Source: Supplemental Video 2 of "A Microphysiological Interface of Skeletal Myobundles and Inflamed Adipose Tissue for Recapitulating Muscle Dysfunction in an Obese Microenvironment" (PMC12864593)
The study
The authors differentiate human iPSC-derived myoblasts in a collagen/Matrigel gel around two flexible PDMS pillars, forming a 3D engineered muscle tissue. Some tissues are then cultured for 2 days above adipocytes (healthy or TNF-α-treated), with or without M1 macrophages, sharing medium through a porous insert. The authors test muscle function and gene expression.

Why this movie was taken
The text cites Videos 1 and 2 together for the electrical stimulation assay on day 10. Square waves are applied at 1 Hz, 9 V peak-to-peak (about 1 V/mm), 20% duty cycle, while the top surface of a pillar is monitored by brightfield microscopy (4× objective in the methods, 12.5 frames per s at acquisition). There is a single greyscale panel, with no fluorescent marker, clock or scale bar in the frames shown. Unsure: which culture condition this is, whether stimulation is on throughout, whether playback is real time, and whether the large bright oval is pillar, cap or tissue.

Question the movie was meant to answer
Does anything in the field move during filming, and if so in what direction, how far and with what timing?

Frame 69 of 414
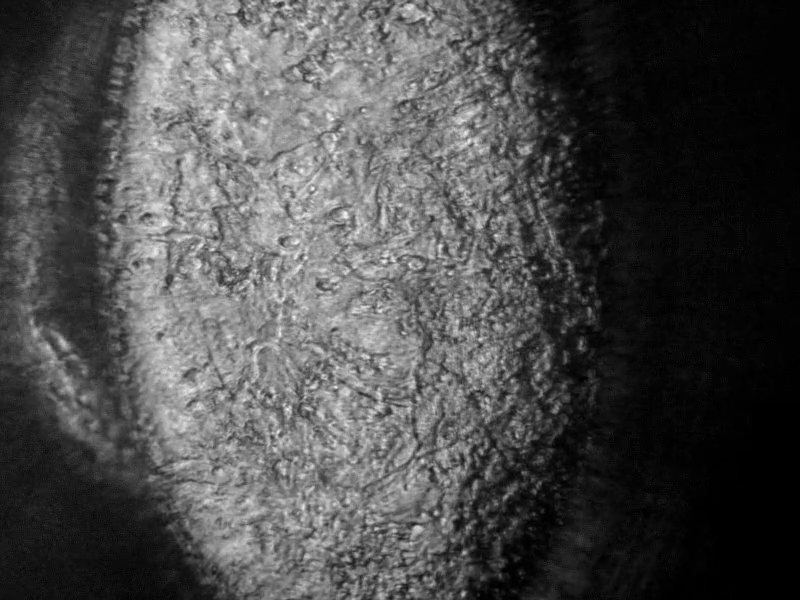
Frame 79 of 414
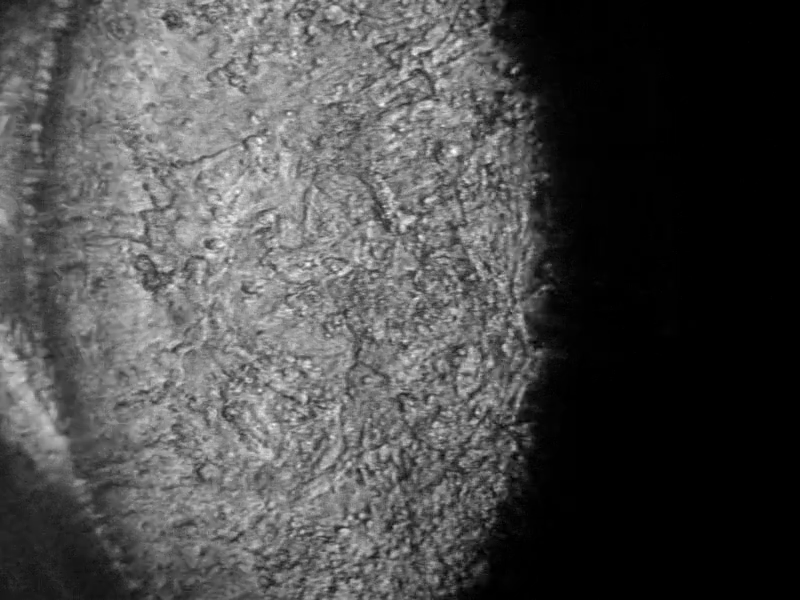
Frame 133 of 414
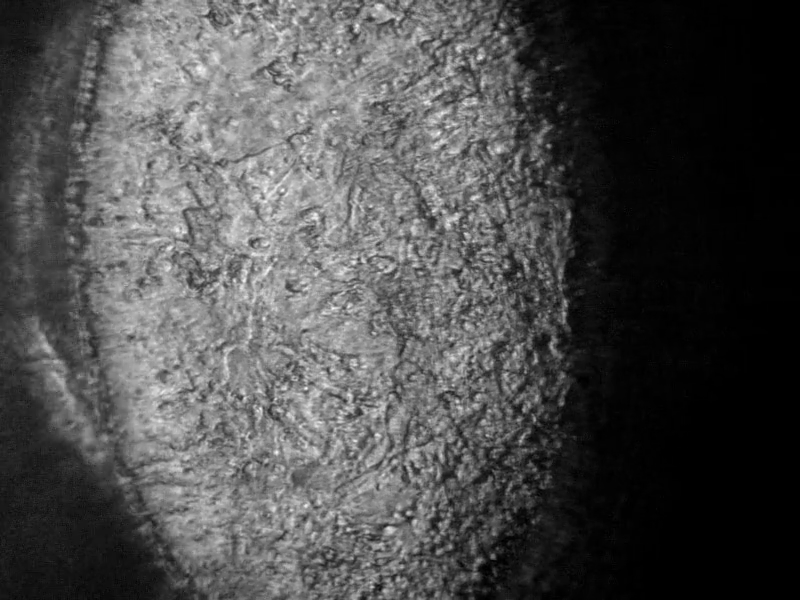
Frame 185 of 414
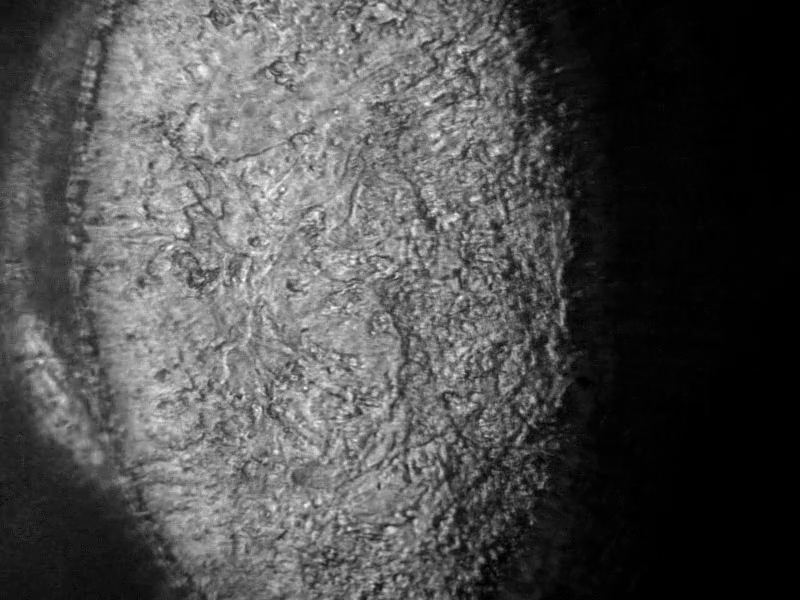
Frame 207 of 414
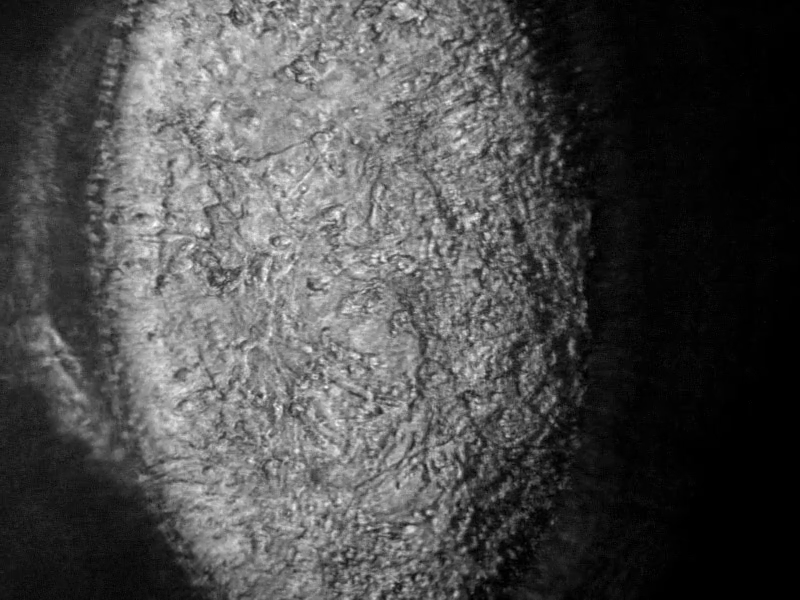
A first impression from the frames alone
Stroke size falls steeply over the first three pulls after a quiet start, then nearly levels off. Seen: after no motion through frame 68, successive strokes measure about 21, 13, 7, 6 and 5% of the oval's width. Most of the loss is between strokes 1 and 3. Established: after rest, sarcoplasmic reticulum calcium load and excitability can make the first twitch larger. Inference: the large first pull may be a rest-dependent twitch that runs down to a paced steady state within a few beats, faster than ordinary fatigue would be expected. Loss of capture in some myotubes, electrode polarization, tissue slipping on the pillar or early repositioning could give the same curve. If real, averaging over strokes would mix two contractile states.

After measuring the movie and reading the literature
Lab-grown muscle's first pull dwarfs later ones
In both filmed pieces of lab-grown human muscle, the first pull after a still period was the largest: in one the pulls shrank to about a quarter within five beats, in the other they halved after the first and then held steady; the cause was not tested.

What could not be tested comes first. Movie 2 has no usable fixed mark, so movement of the sample cannot be directly excluded there. No movie varies the rest before stimulation, repeats a train, images calcium or logs current. Rest dependence and cause are therefore untested.

What is seen is clear. In movie 2 the pillar is still through frame 68, then is pulled five times along one axis by 105, 64, 35, 30 and 24 pixels; the fifth is 23% of the first. Four surface patches matched directly to frame 1 agree within about two pixels. The reader's numbers hold. Two details do not: the last two pulls still shrink by 15-19%, so the curve has not levelled; and, measured from the original rest position, peaks are 105, 91, 48, 40 and 34 pixels, so part of the second pull's loss is incomplete relaxation.

The only other movie also starts still and also has its largest pull first: 16.9, 9.5, 9.1, 9.1 and 8.8 pixels. Three background patches there do not follow the pillar (slopes of 0.017 or less), which excludes stage motion. So a largest first pull is 2 of 2 tissues, while the multi-beat fall is 1 of 2.

The best explanation is real rundown at contraction onset after a still period. Movie 1's step to a plateau suits a rested first twitch. Movie 2's continuing fall suits it less, and fits falling delivered field or lost myotubes, both plausible with 200 ms pulses. I give the rest-dependent cause about 40%. Ordinary fatigue is unlikely after five twitches. Movie 2's uneven beat spacing, which also disagrees with 1 Hz at the stated frame rate, argues against absolute timings and leaves irregular contraction or dropped frames possible.

The source text read and Figs 1, 2, 3 and 5 do not report beat-by-beat size; supplementary figures were unavailable. Force comes from the maximum displacement, which would tend to select the first pull (inference). With an approximate scale, the two tissues differ about 2.6-fold on pull one and 1.1-1.2-fold on pull five, but movie 2 was still falling and the conditions are unknown. The nearest paper opened, on intact rat muscle, found no twitch loss at 1 Hz. Searches found no first-beat report in engineered muscle, though activity-dependent decline is a known kind of effect. The test is repeated trains after varied rests with logged current.

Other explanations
(a) Electrode polarisation or gas lowering the field. For: 200 ms bipolar pulses (Fig. 5B); gradual fall in movie 2. Against: movie 1 drops once and holds. No current log. About 20%.
(b) Loss of captured myotubes by long pulses or lasting depolarisation. For: strokes 3-5 of movie 2 are nearly scaled copies, and 25% of stroke 1 is unrelaxed when stroke 2 starts. Against: movie 1 holds. Not separable from calcium without imaging. About 20%.
(c) Ordinary metabolic fatigue. Against: five contractions; intact rat muscle kept its twitch force at 1 Hz. About 5%.
(d) Slipping, or early repositioning of the sample. Against: movie 1 background fixed; movie 2 pillar moves as one body and returns to within about 10 px. For: no background check in movie 2, where the base never fully returns. About 8%, movie 2 only.
(e) Tracking, focus or sampling artefact. Two methods and four regions agree; peaks are broad against sampling. About 2%.
(f) Irregular or spontaneous contraction, or dropped frames, in movie 2 (intervals 64 and 79; abrupt rise in stroke 2). A contributor, about 10%.
(g) Incomplete relaxation explains part of stroke 2 only; from original rest the fall is still 68% by stroke 5.

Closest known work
Nearest opened paper: PMC12278345 (keyword passages). Same: twitch size followed at 1 Hz from rest. Differs: intact rat muscle, nerve stimulation, and twitch force did NOT decrease at 0.25-1 Hz. Left as new: a 47-77% fall within five beats in two engineered human tissues, not described in the passages read.
Others opened by passages: PMC9282836 (human myobundles at 2 Hz, 10-20 s shown as a repeatable pattern, supplement with full 40 s unseen, so an onset effect may be plotted there); PMC12487923 (human muscle on pillars; warns repeated stimulation fatigues tissues); PMC13247415 (cites deterioration under prolonged stimulation, possibly electrolysis; slower); PMC13168760, PMC4337710, PMC9421439 (engineered twitch assays; no first-beat effect found). Source PMC12864593: maximum displacement only. Abstract only: PMC8730720 (depolarisation-induced failure of coupling), PMC5358005 (sag in unfused tetani). None read end to end.

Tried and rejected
Stage motion: rejected in movie 1, untestable in movie 2. Drift of the tracker: rejected. Missed peaks at 12.5 frames/s: rejected (broad peaks). Right bright margin as position: dropped, it shifts with focus and tilt and moves about a third as far as the texture at stroke 1; the reader's 'both oval margins' are not good trackers. Left bright band in movie 2: tracking failed, it disagrees with the pillar by tens of px and was not used. Single exponential to zero in movie 2: misses by up to 7 px.

